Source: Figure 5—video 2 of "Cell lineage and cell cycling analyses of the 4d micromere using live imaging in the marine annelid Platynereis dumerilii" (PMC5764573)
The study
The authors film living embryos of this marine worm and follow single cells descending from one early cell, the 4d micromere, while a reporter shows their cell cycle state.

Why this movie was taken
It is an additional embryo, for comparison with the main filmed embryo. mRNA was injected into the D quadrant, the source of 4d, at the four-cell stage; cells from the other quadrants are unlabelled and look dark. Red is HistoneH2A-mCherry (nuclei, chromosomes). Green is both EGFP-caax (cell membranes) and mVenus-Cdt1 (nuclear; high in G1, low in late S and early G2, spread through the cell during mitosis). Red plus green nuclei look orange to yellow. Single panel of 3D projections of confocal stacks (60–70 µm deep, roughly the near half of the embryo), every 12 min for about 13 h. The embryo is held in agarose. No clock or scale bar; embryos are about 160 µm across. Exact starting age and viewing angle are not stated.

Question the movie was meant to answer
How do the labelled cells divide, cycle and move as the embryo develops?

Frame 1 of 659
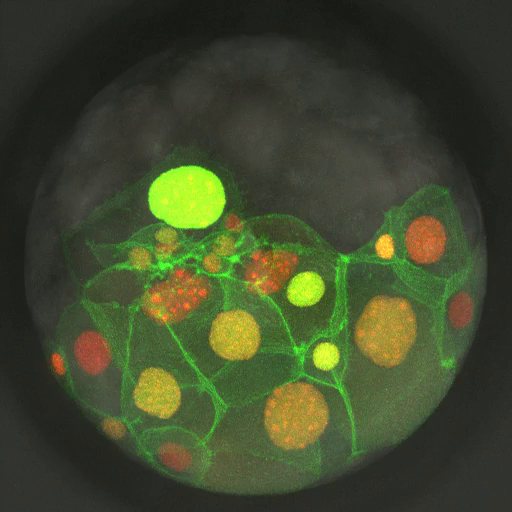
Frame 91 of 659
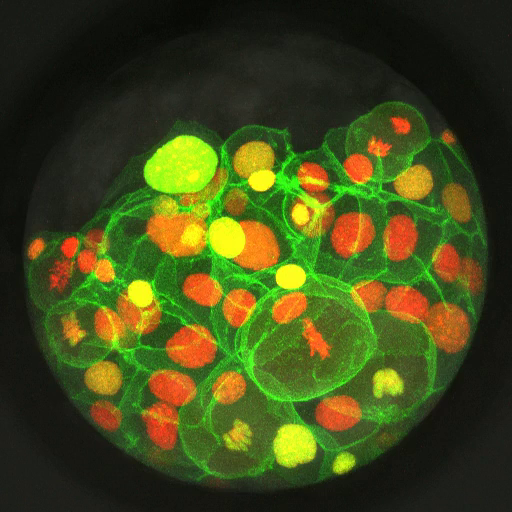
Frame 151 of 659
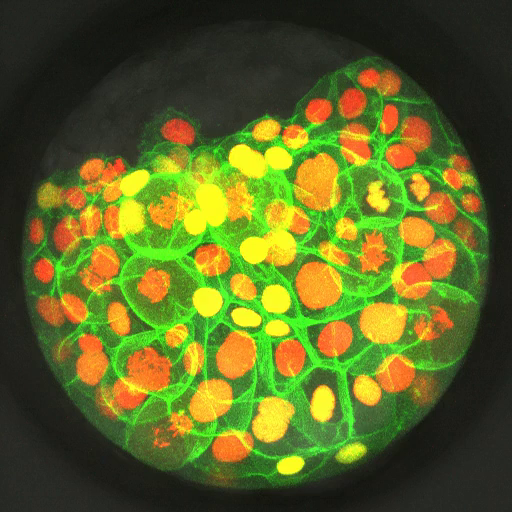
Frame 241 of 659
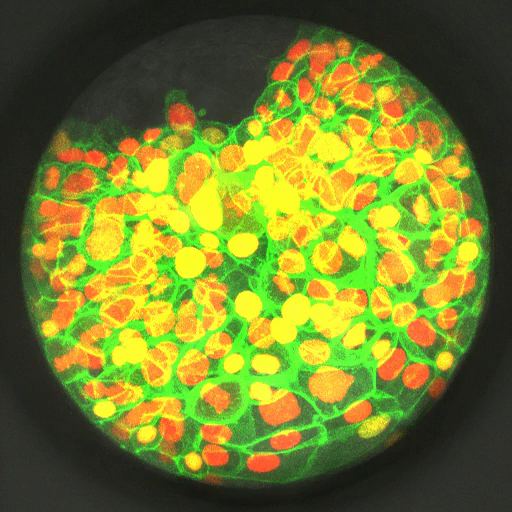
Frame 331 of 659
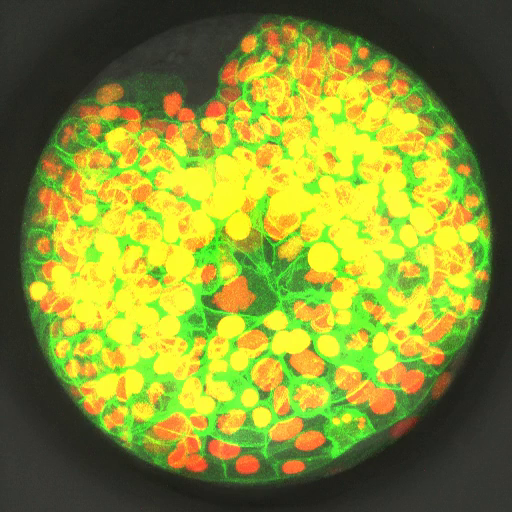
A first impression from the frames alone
The most Cdt1-rich nucleus gives a daughter that is Cdt1-low and stays low. Seen: the 4D nucleus holds the strongest Cdt1 signal until about frame 91 and is condensed at frame 112. From frame 131 the visible nucleus there is much smaller, Cdt1-low, and remains so to about frame 261 (roughly 2.6 h) without visible mitosis, while many neighbours refill with Cdt1. Inference: 4D's stock was destroyed or diluted into yolky cytoplasm, and this daughter entered a long S or G2 with little G1. The mother was long in a Cdt1-high state and this daughter long in a Cdt1-low state, so the endodermal lineage may change its cycle at this division. The second daughter is hidden, so unequal partition is possible.

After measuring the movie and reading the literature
Yolky 4D cell divides; small daughter stays Cdt1-low
In 3 of 3 filmed worm embryos, the big yolky cell 4D carries a very strong Cdt1 reporter signal until it divides, and its small daughter nucleus briefly shows the reporter, loses it within one to two time points and then stays low, without a division being seen, for as long as it was measured (about 1.3 to 3.6 hours).

Untested first: there is no EdU, no geminin-type reporter and no raw stack here, so the cell-cycle phase and the cause of the Cdt1 fall are inferred.

The first reader's event is real, but the nucleus followed is one of two daughters, and it does not skip a Cdt1-positive stage. In Sample C the large 4D nucleus is intensely green from frame 1 to 91. At 101 its chromosomes are condensed and reporter fills the cell; at 111 two telophase sets lie side by side; at 121 a smaller red nucleus stands at the yolk edge. Its green/red ratio is 0.17-0.28 at all 15 time points to frame 261 (2.8 h), against at least 1.29 in the mother, and its green is among the lowest 4% of detected nuclei. No mitosis appears. Later other cells cover it.

Samples A and B show the same division (3 of 3 embryos): a small red nucleus at the yolk edge and a large, lobed, dim red one under the putative germ cells. In B the areas are about 480 and 1970 px, from 2600 px in the mother. I therefore read C's nucleus as the small product.

Both products are green at telophase in 3 of 3 embryos: 75 and 133 in A, 98 and 104 in B, 204 and 214 in C. The small one is low within one to two time points and stays low while measured: 3.6 h in B, about 1.3 h in A. Simple dilution is unlikely to explain this. The paper's calibration suggests a very short G1, then degradation in S, then late S, early G2 or arrest.

Several measurements go the other way. The large daughter reads 0.20-0.36 in B and rises from 0.39 to 0.85 in A, so its staying low is not shown. The small one in B creeps to 0.17 at the end. Green lies on condensed chromosomes although the construct should not bind them. 4D ranks only at the 83rd-95th percentile of displayed green, so 'the most Cdt1-rich' is unproven.

The paper labels 4D and shows its bright nucleus, but I found no text or plot on its division; some figure supplements were not opened. It plots the same kind of curve for 8ML/R in all three samples. Ilyanassa macromeres were not seen to divide again. Older nereid lineage work was not read. What is left as new is one more cell showing a known reporter pattern, with no claim for the endodermal lineage.

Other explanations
1) Dilution into yolky cytoplasm alone. For: green spreads through the cell at frame 101. Against: green is back at both sets at telophase before falling, in 3 of 3 embryos. About 12% as the main cause.
2) The red nucleus is an ectodermal neighbour. For: projection and a crowded margin. Against: it lies where a condensed telophase set was one time point earlier in 3 of 3 embryos. About 7%.
3) Unequal partition of reporter. For: telophase green is lower in the small set in A (75 against 133). Against: near equal in B (98 against 104), saturated in C, and the large sister also falls in the two embryos where it was measured. A contributor at most; about 10% as main cause.
4) Low translation or loss of injected mRNA in this cell. Against: in B and C many other nuclei keep or gain green and the daughter ranks at the bottom. Not excluded for the persistence; about 15%.
5) Depth or display effect. Against: red stays strong in the small nucleus while green is near background. About 3% for the small daughter; more likely for the deep large one.

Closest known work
Nearest: PMC5764573 (source, opened). Same embryos; plots the same high, sudden fall and long low mVenus-Cdt1 pattern for 8ML/R, and shows a short-signal sister in Figure 1B. Left as new: only that 4D and its small daughter show it too.
PMC2676505 (Ilyanassa, opened): 4abc and the remaining macromeres were not seen to divide again (cycles over 300 min); here Platynereis 4D does divide.
PMC3724503 (Crepidula, opened by term search): nothing found on 4D's division, only a general 4d passage.
PMC6805352 (Platynereis, opened): episphere lineage; passages found do not treat 4D's division.
PMC4008618, PMC3348064, PMC4407770: search openings only. Wilson 1892 and Fischer and Arendt 2013, cited in the source, were not read and may record 4D's later division.

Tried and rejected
Segmented areas at a global threshold leaked into neighbours and were replaced by local windows. Total Cdt1 through mitosis could not be balanced: projections, and clipping in C. 'Most Cdt1-rich nucleus' is not supported by displayed rank (85-88th percentile in C, 83-95th in B). 'Both daughters stay low' was dropped: the large one reads 0.20-0.36 in B and returns to 0.85 in A, with overlying nuclei that I could not separate, and was not measured in C. The small daughter could not be followed reliably past frame 271 in C or 301 in B; in A it was seen later but not measured. A purely G1 mother is not favoured, because the high state runs into mitosis.

